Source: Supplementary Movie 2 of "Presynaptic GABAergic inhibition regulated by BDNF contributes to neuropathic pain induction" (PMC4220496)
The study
The authors examine how GABA acts on the central terminals of primary sensory neurons in the mouse spinal cord, and whether nerve injury or the growth factor BDNF alters this. They use electrophysiology, imaging and pain behaviour tests.

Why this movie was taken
It is the injured example in a set that also has an uninjured and a BDNF-treated slice. It shows the superficial dorsal horn in a 300 µm transverse spinal cord slice from an adult male Advillin-GCaMP3 mouse, 2 days after chronic constriction injury of the sciatic nerve. The calcium sensor GCaMP3 (brighter when calcium rises) is expressed only in sensory neurons, so signal here comes from their afferent fibres and terminals. Two-photon imaging, one field, shown in false colour (no colour key in the frames). The slice receives high KCl (40 mM, depolarizing), then GABA (1 mM), then KCl plus GABA; glutamate receptor blockers are in the KCl solution. Solution changes are not labelled. Scanning was at 1 Hz; the file repeats frames and no clock is printed, so exact timing is unsure. Scale bar 10 µm.

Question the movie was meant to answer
How does calcium in the afferent terminals of an injured animal behave during each of the three applications?

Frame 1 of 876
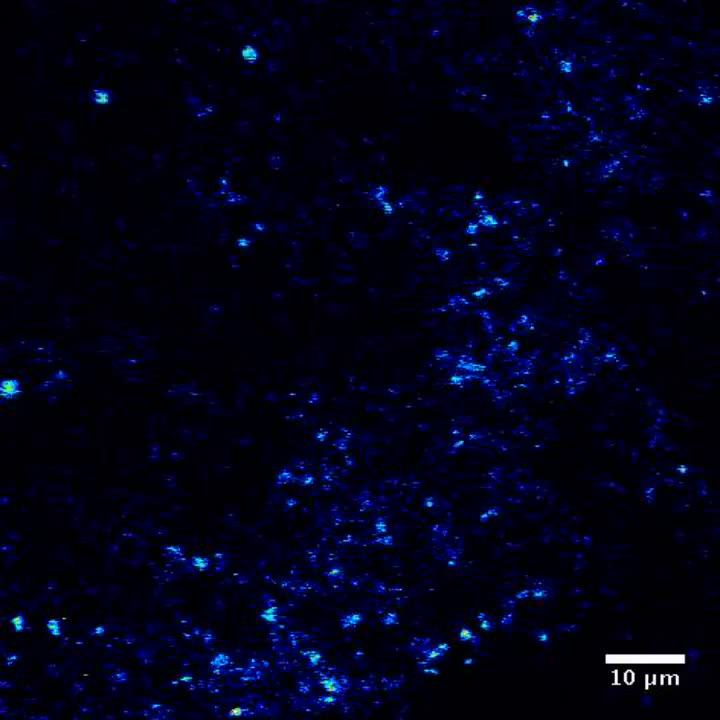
The cells on view are the central endings of sensory neurons whose bodies lie in the dorsal root ganglia. Their axons branch in the superficial dorsal horn and form small swellings, where calcium entering through voltage-gated channels triggers transmitter release onto spinal neurons. From other work, these neurons keep chloride high through the importer NKCC1, so GABA opening GABA-A receptors lets chloride out and depolarizes the terminal. That usually still inhibits release, by shunting current and inactivating channels [PMC7158864], while GABA-B receptors suppress calcium channels directly [PMC7795800].

High KCl will depolarize the terminals and show how much calcium they can admit; GABA alone tests whether its own depolarization is enough to raise calcium; the combination tests whether GABA still restrains calcium entry two days after nerve injury. Blocking glutamate receptors during KCl limits feedback from the surrounding circuit.

The terminals now appear to be at rest, probably before KCl arrives. GCaMP3 is dim in most of them, with micrometre-sized spots, probably boutons, scattered through a faint mesh of finer fibres. A few brighter spots may hold more calcium or simply more sensor. The oval dark gap among the fibres, roughly 13 by 7 µm, is probably an unlabelled dorsal horn cell body.

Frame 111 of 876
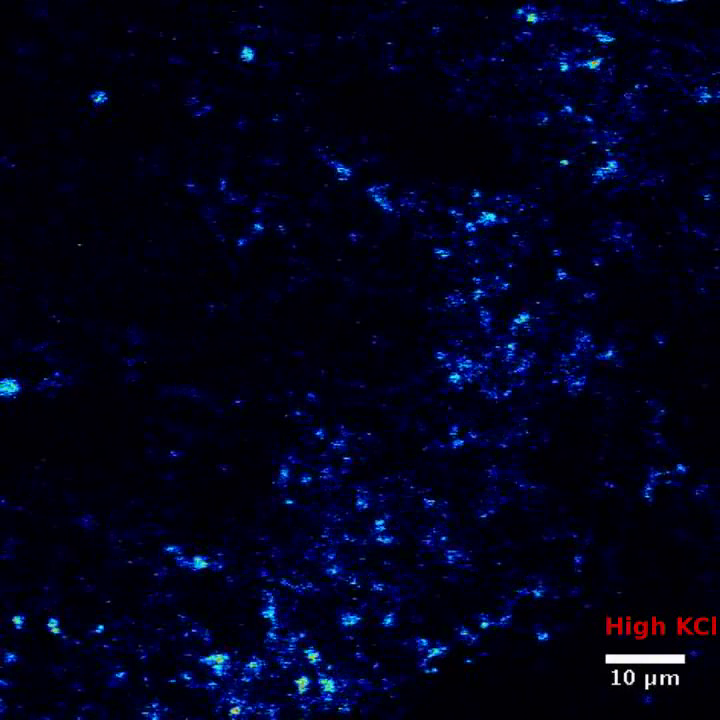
High KCl is starting to depolarize the afferents; calcium is rising strongly in only a few boutons so far, but slightly in many. The "High KCl" caption shows that the application has begun, so the earlier frames were indeed baseline. GCaMP3 leaves that level gradually, within about 15 frames of the caption appearing, and by now every cluster is a little above rest. The large gains are in scattered boutons and short fibre segments beside the probable cell-body gap and in the dense terminal cluster at the lower edge of the field.

Raised potassium shifts the potassium equilibrium potential to a less negative value, so the membrane depolarizes and voltage-gated calcium channels begin to open. The slow start probably reflects solution exchange and diffusion into the slice, with the strongest early responders perhaps better exposed or richer in calcium channels. Several brighter resting spots have not increased, so their signal may be largely sensor content. Because separate clusters gain together while those spots hold, a focus shift is an unlikely cause of the rise, although it could add or remove individual spots. This is the onset, not the full response.

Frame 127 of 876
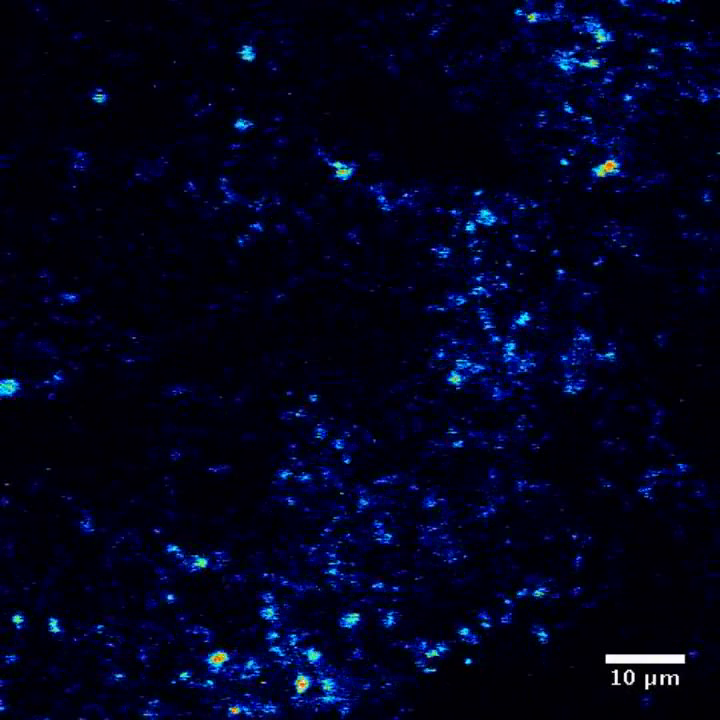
Calcium is still climbing, steeply in a subset of afferent boutons and more modestly through much of the arbor. The boutons beside the probable cell-body gap, those in the upper varicosities and the large ones in the lower cluster brighten over successive frames and hold their gain, and one isolated bouton near the gap that was barely visible now stands out. Thin fibres among the upper varicosities and in the middle cluster gain too, while the mesh between the clusters has changed least. This confirms the onset noted before, because flicker or a focus shift would not raise so many separate boutons steadily while others stay unchanged.

The responses differ in timing. Some boutons were already well up before this interval, whereas others brighten only toward its end. Channel density, sensor content and local potassium probably all contribute.

The caption has gone, yet the signal has not fallen overall. If it marks the application, potassium is probably still reaching or leaving the tissue slowly, and calcium clearance and GCaMP3 decay add further lag.

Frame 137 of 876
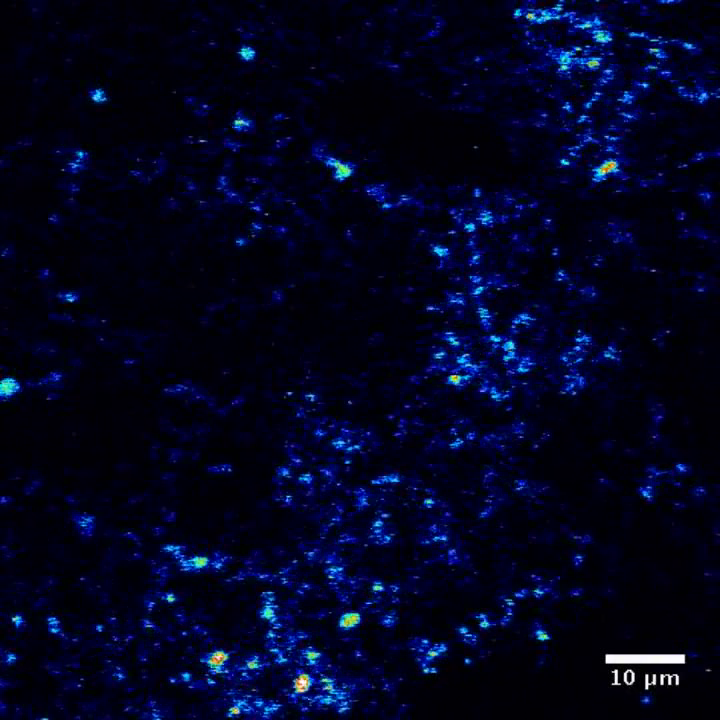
Calcium is still rising, and the response is slowly spreading to more of the afferent arbor. The clearest newcomer is a large bouton just above the dense lower cluster. It changes little at first, then brightens strongly in the later scans and stays bright, as expected if its depolarization has only now opened enough calcium channels for entry to outpace clearance. In the cluster above the probable cell-body gap, GCaMP3 also fills in along thin strings of spots, probably varicosities along the same axon branches, so calcium is rising in small-calibre fibres as well as in the largest boutons.

Many isolated boutons remain near their earlier level, and one in the lower cluster has dimmed slightly. A uniform focus or laser change would not produce this mixture. The gradual recruitment fits potassium still building up in the tissue, although differences in channel density or GCaMP3 content could also stagger the responses. The peak has probably not been reached.

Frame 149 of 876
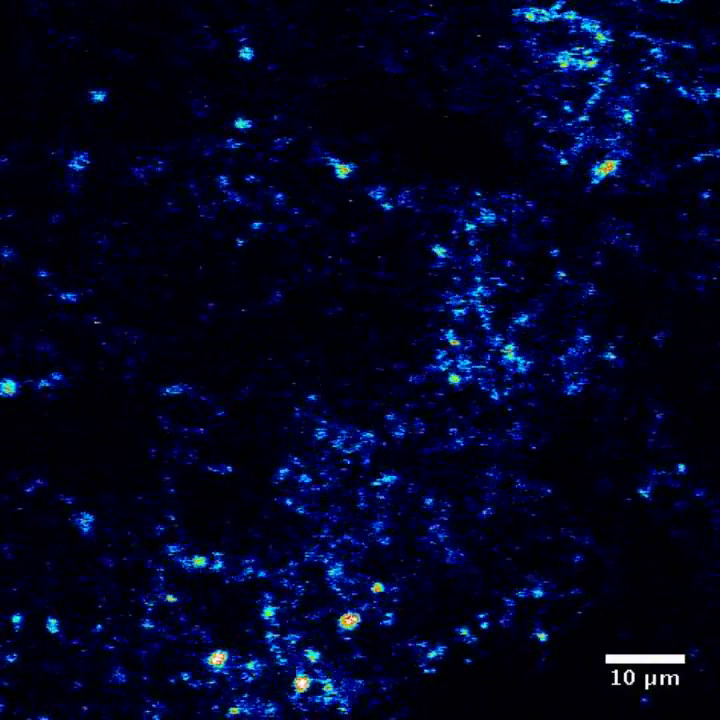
Calcium is now rising across the whole afferent field, with individual boutons differing in timing and speed. The upper varicosities, the middle cluster and the fine mesh all gain GCaMP3 signal in this interval, and the mesh, slow until recently, is catching up. So many branches rising together fits potassium depolarizing the tissue as a whole, and not only the large boutons. The large bouton above the dense lower cluster, the newcomer in the last note, climbs further in the later scans. A small bouton just above it behaves differently: it sinks back close to the surrounding level, then jumps within about one scan to become one of the brightest points, and is already a little dimmer at the end.

A smooth build-up of potassium would not by itself produce such a step. That terminal probably crossed a threshold, through a burst of spikes in its own axon or sudden opening of its calcium channels, although a brief focus shift could exaggerate the jump. The brightest bouton of the middle cluster eases slightly as a close neighbour gains, so entry and clearance seem to be balanced locally.

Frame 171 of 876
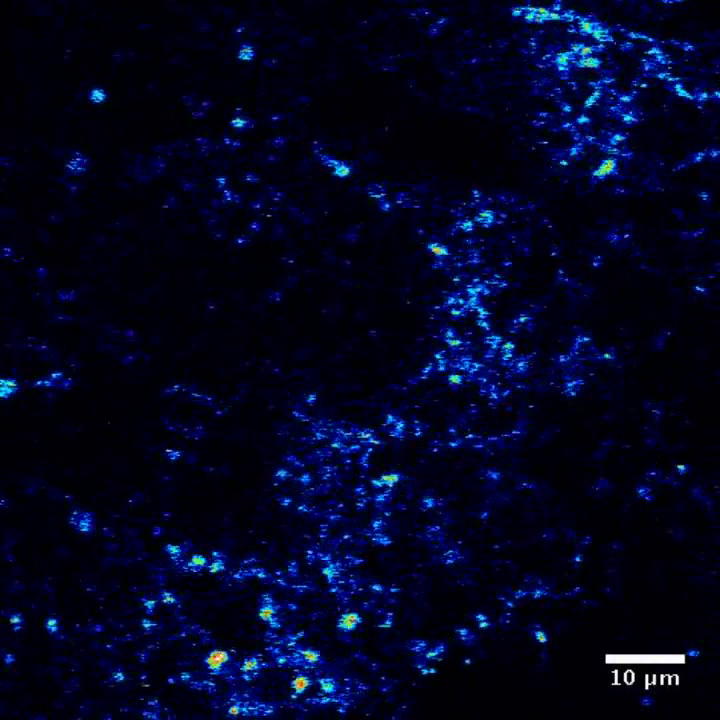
Calcium reaches its peak across the afferent field in this interval, near frame 160, and begins to fall. The upper varicosities, the middle cluster, the mesh and the lower cluster all reach their highest mean GCaMP3 signal within a few scans of one another, about 100 frames after the KCl caption appeared, so the tissue behaves as one slow wave of depolarization. Single boutons still differ. The large bouton above the lower cluster holds its high signal at first, then declines steadily. The two brightest boutons at the lower edge of the field also ease, one early and the other later. The small bouton that jumped last time fades within a few scans and is nearly lost, which fits a brief burst of calcium entry followed by clearance, though it could also have drifted out of focus.

Meanwhile a bouton at the upper edge of the middle cluster and another in the mesh below it rise and stay brighter, so bleaching or a general dimming is unlikely. The mesh is still well above its resting level at the end. Pumps, exchangers and mitochondria are probably overtaking entry in the early responders as calcium channels inactivate or potassium starts to wash out.

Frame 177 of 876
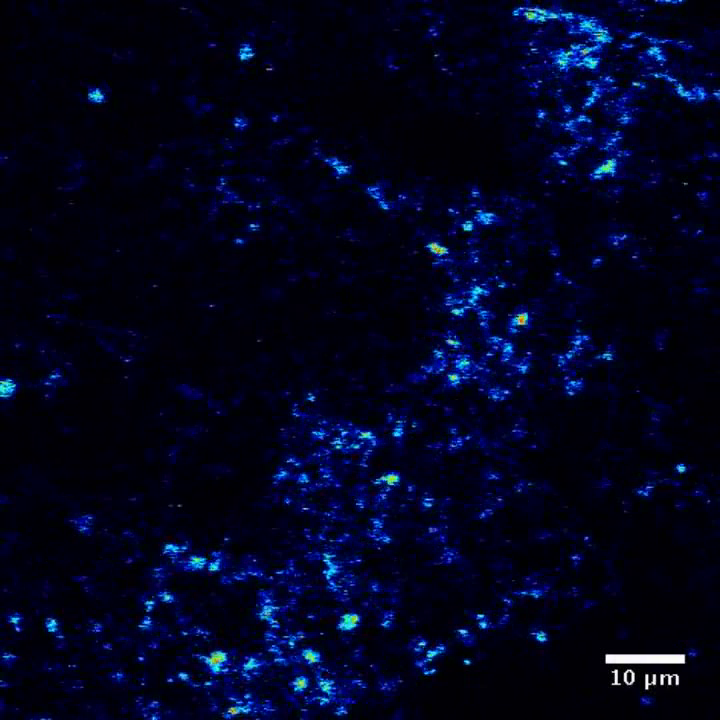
Calcium clearance is winning across the field, most steeply in the lower cluster, while one bouton in the middle cluster is still taking calcium in. That bouton, on the cluster's outer edge, starts close to its surroundings, brightens over several scans and becomes one of the strongest GCaMP3 signals in view. Its close neighbours do not brighten with it, so a shift in focus or laser power is an unlikely cause. A spike burst in its axon should also reach nearby varicosities on the same branch. The isolated rise therefore suggests local calcium-channel opening or perhaps release from internal stores, unless its sister boutons lie out of plane.

In the lower cluster, two of the bright boutons have lost signal early and stay lower, and the brightest holds longer before falling. The upper varicosities, the rest of the middle cluster and the mesh also dim slightly together, which fits potassium beginning to leave the tissue. Staggered decay among the large boutons suggests separate clearance in each terminal. Other boutons, including one in the mesh between the clusters, hold their level, so the overall response is waning unevenly.

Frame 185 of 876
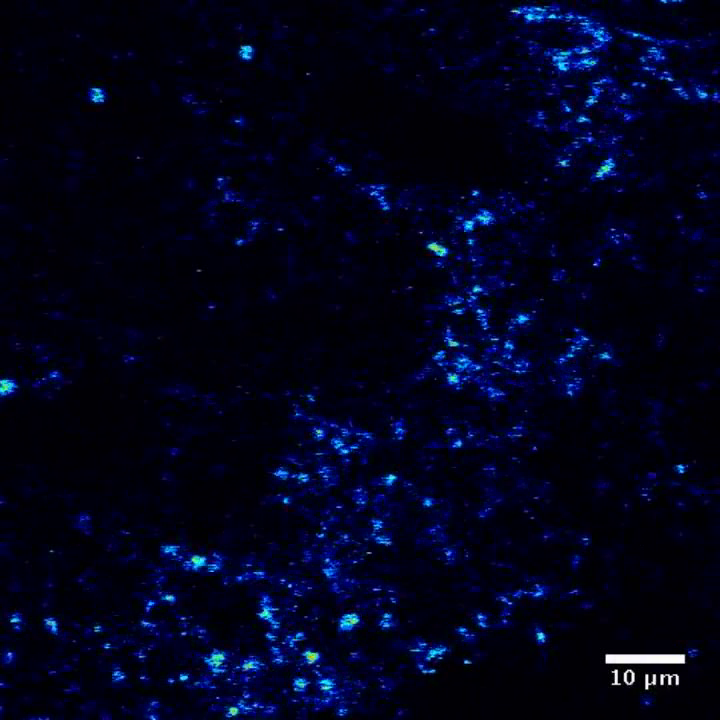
Calcium clearance now leads in most of the strong responders and in the fine fibres, and the isolated rise at the outer edge of the middle cluster has proved brief. That bouton loses most of its GCaMP3 signal early in the interval, then stays low but visible, while two bright neighbours in the cluster largely hold their level. The quick fall suggests that calcium entry, or release from stores, stopped abruptly. A bouton's small volume then lets pumps, exchangers and buffers lower calcium quickly.

The bouton in the mesh between the clusters, which seemed to hold its level in the last note, also declines, steadily from scan to scan, and the upper varicosities lose signal as a group. In the lower cluster one large bouton falls markedly and the one above it eases slightly, but others remain bright, so some terminals are still retaining or admitting calcium. This unevenness argues against simple bleaching, though a slight focus shift could contribute. The afferents are probably repolarizing as potassium washes out, with calcium-channel inactivation a possible added cause.

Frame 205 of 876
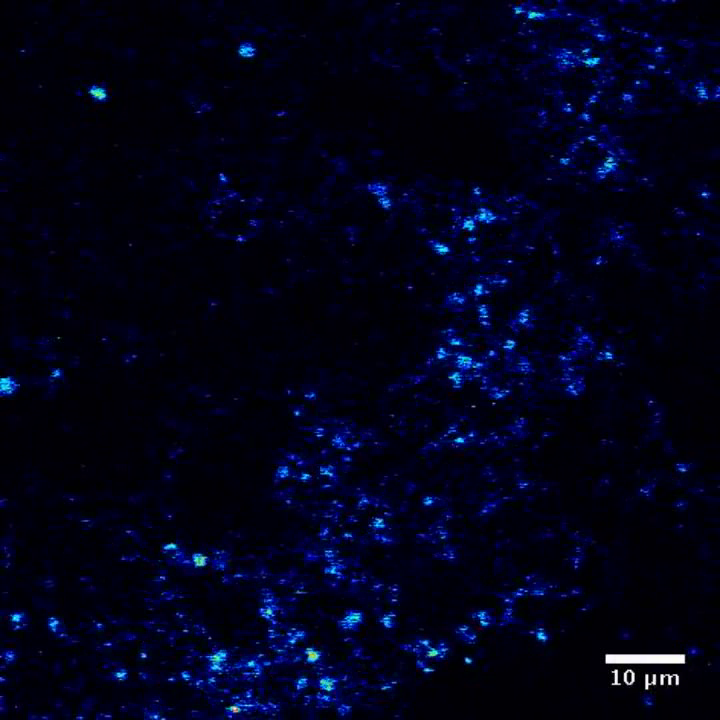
Calcium is still being cleared across the afferent arbor, with no sign that a second application has begun to raise it. One small bouton in the mesh between the clusters loses its GCaMP3 signal almost at once and does not recover. Another, at the upper outer edge of the middle cluster, dims a few scans later and stays low. The large bouton above the lower cluster eases early, then holds roughly steady, as expected if clearance slows as calcium nears rest.

The thin axon branches at the upper edge of the field fade more gradually, leaving separate varicosities. Their high surface-to-volume ratio should let membrane pumps and exchangers lower calcium effectively, although a slight focus shift could also remove a fine fibre.

Several boutons in the lower cluster and two isolated ones beyond the mesh remain bright. With neighbours falling, these probably carry more sensor or hold residual calcium, so their brightness alone does not show continuing entry.

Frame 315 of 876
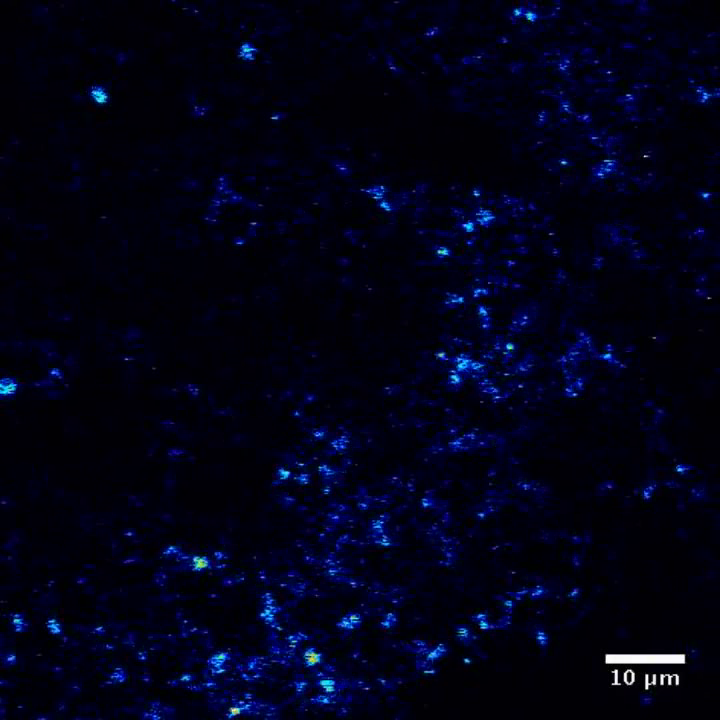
The afferents have settled close to rest, with calcium clearance nearly finished and no new entry across the arbor. The strong responders to KCl complete their decay slowly: one bouton in the upper varicosities that was still clearly bright at the start sinks to background, and the large boutons of the lower cluster lose further GCaMP3 signal, most of it in the first half of this stretch. Such a tail suggests that the last of the calcium load is cleared slowly, by pumps and exchangers and perhaps by mitochondria giving back what they stored. The faint mesh between the middle and lower clusters thins slightly. After that, individual boutons only flicker around a steady level. A slight drift of the slice could also hide some of the thinnest fibres.

Several bright boutons in the lower cluster, and the isolated ones away from the mesh, stay bright throughout this long stretch. That favours high sensor content or a higher resting calcium over residue from the KCl response, which should have kept falling.

No shared rise marks a second application. Either GABA has not yet reached the tissue, or its depolarization is too small to open enough calcium channels; without a caption, these frames cannot separate the two.

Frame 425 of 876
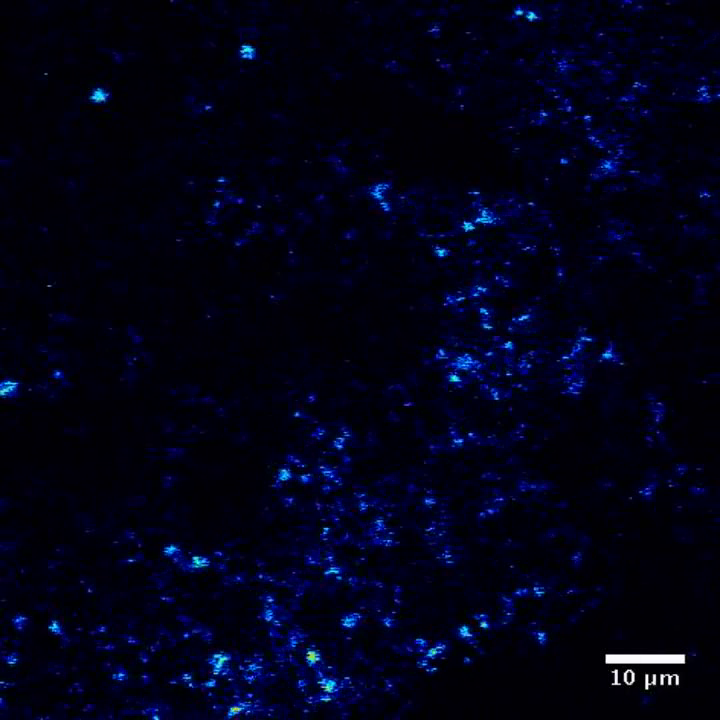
GABA has now been applied, and the afferent terminals do not take up calcium together in response. GCaMP3 stays close to its resting level in the middle and lower clusters and in the fine mesh, both while the "GABA" caption is shown and after it goes. The caption appears only partway through this interval, so the quiet stretch in the last note was most likely recovery from KCl and not a failed GABA response.

GABA-A channels are probably opening, but the resulting depolarization may be too small, or too strongly shunted, to open many calcium channels; GABA-B receptors could restrain those channels further. GCaMP3 would also miss very small calcium changes, so silence here does not mean that GABA has no effect.

One bouton beside the lower cluster ends dimmer, but it fluctuated before GABA too. A faint fibre beyond the middle cluster emerges before the caption, so neither is clearly a GABA response. The KCl rise lagged its caption, so a late response remains possible.

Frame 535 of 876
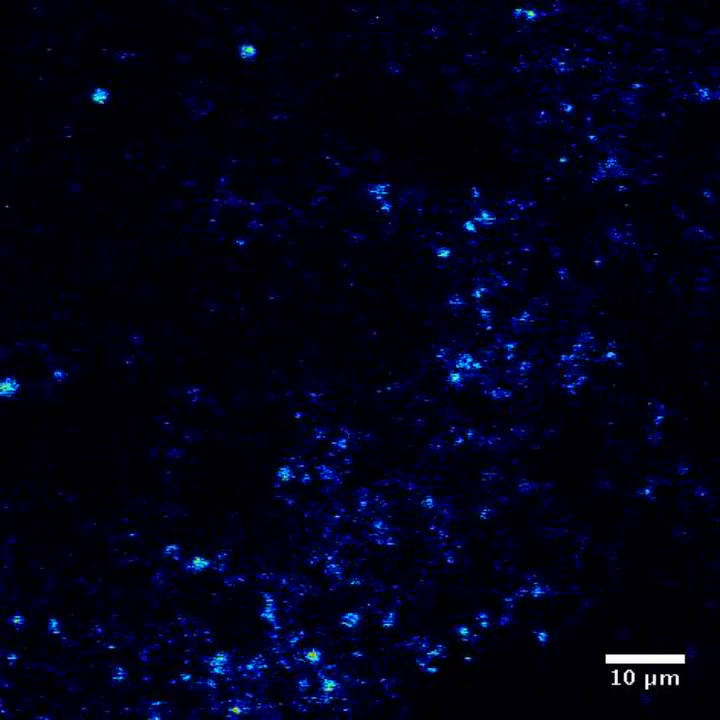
The afferent terminals still take up no detectable calcium in response to GABA. GCaMP3 stays near its resting level in the middle and lower clusters, in the mesh between them and in the isolated boutons. A bouton at the edge of the mesh brightens once and is back at its earlier level by the next view, which is no more than flicker. The KCl rise developed within a comparable or shorter stretch after its caption, so the late GABA response left open in the last note now looks unlikely.

Two days after injury, then, GABA's depolarization alone does not seem to open enough calcium channels here to raise calcium visibly. This does not show that the terminals failed to depolarize, nor whether GABA can still restrain entry. The steady bright boutons argue against much bleaching or drift, leaving a usable baseline for KCl plus GABA, whose effect is not yet visible.

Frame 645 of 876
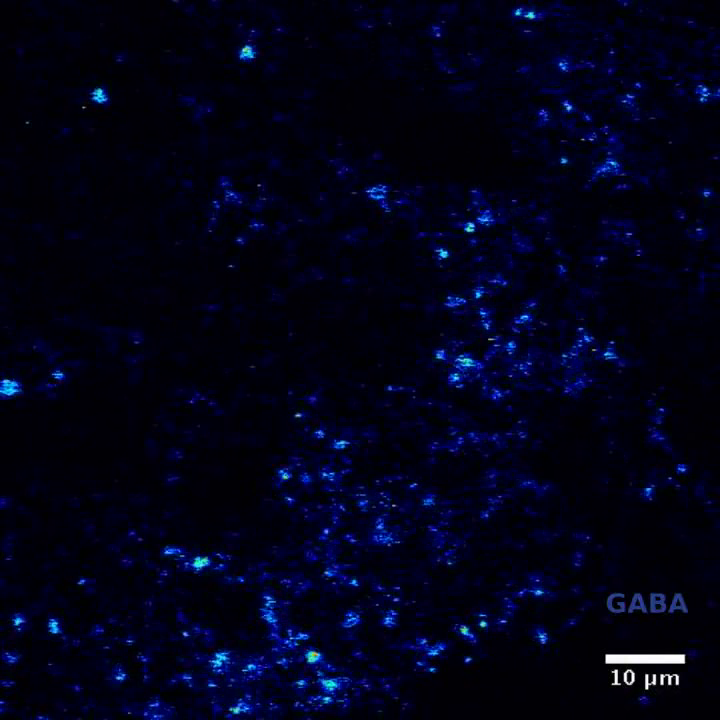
The afferent terminals remain near resting calcium, and the "GABA" caption has now returned at the end of this stretch. GCaMP3 holds its level in the middle and lower clusters, the mesh and the isolated boutons. Two small boutons at the outer edge of the lower cluster brighten and dim between scans, but show no sustained rise, so they are not a clear response.

The gap between captions was probably washout of the first GABA application, at least in part, and its end produced no calcium rebound. The new caption may mark GABA being given ahead of the KCl plus GABA step, so that GABA-A and GABA-B receptors are already engaged when potassium arrives. That is a guess, since no KCl caption is shown yet.

The caption has only just appeared, so this second exposure cannot be judged yet. The stable boutons still provide a baseline for testing whether GABA limits depolarization-driven calcium entry.

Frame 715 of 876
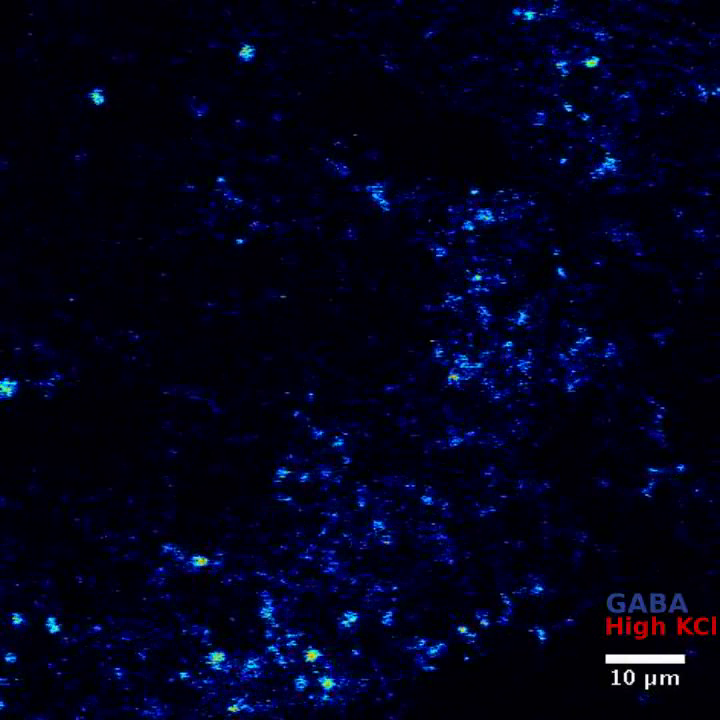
The afferents now face KCl and GABA together, and calcium entry has begun. The "High KCl" caption joins the "GABA" caption partway through, supporting the guess that GABA was given first so its receptors would be engaged before depolarization. GABA alone again raised no clear shared signal in that short lead.

After KCl joins, GCaMP3 creeps up in every cluster. The clearest responder is a small bouton in the varicosities at the upper edge of the field: it is near background at first, appears late and is bright at the end. Two boutons in the lower cluster that answered strongly to KCl alone also climb steadily over the later scans, well beyond their usual flicker. Two boutons at the top of the middle cluster finish no brighter, and the mesh gains least, so a uniform focus or laser change is unlikely.

The first KCl response was at much the same stage at this distance from its caption, so GABA has not visibly delayed the onset. It could still limit how far calcium rises, by shunting the membrane or suppressing calcium channels. This is too early to call inhibition or its loss.

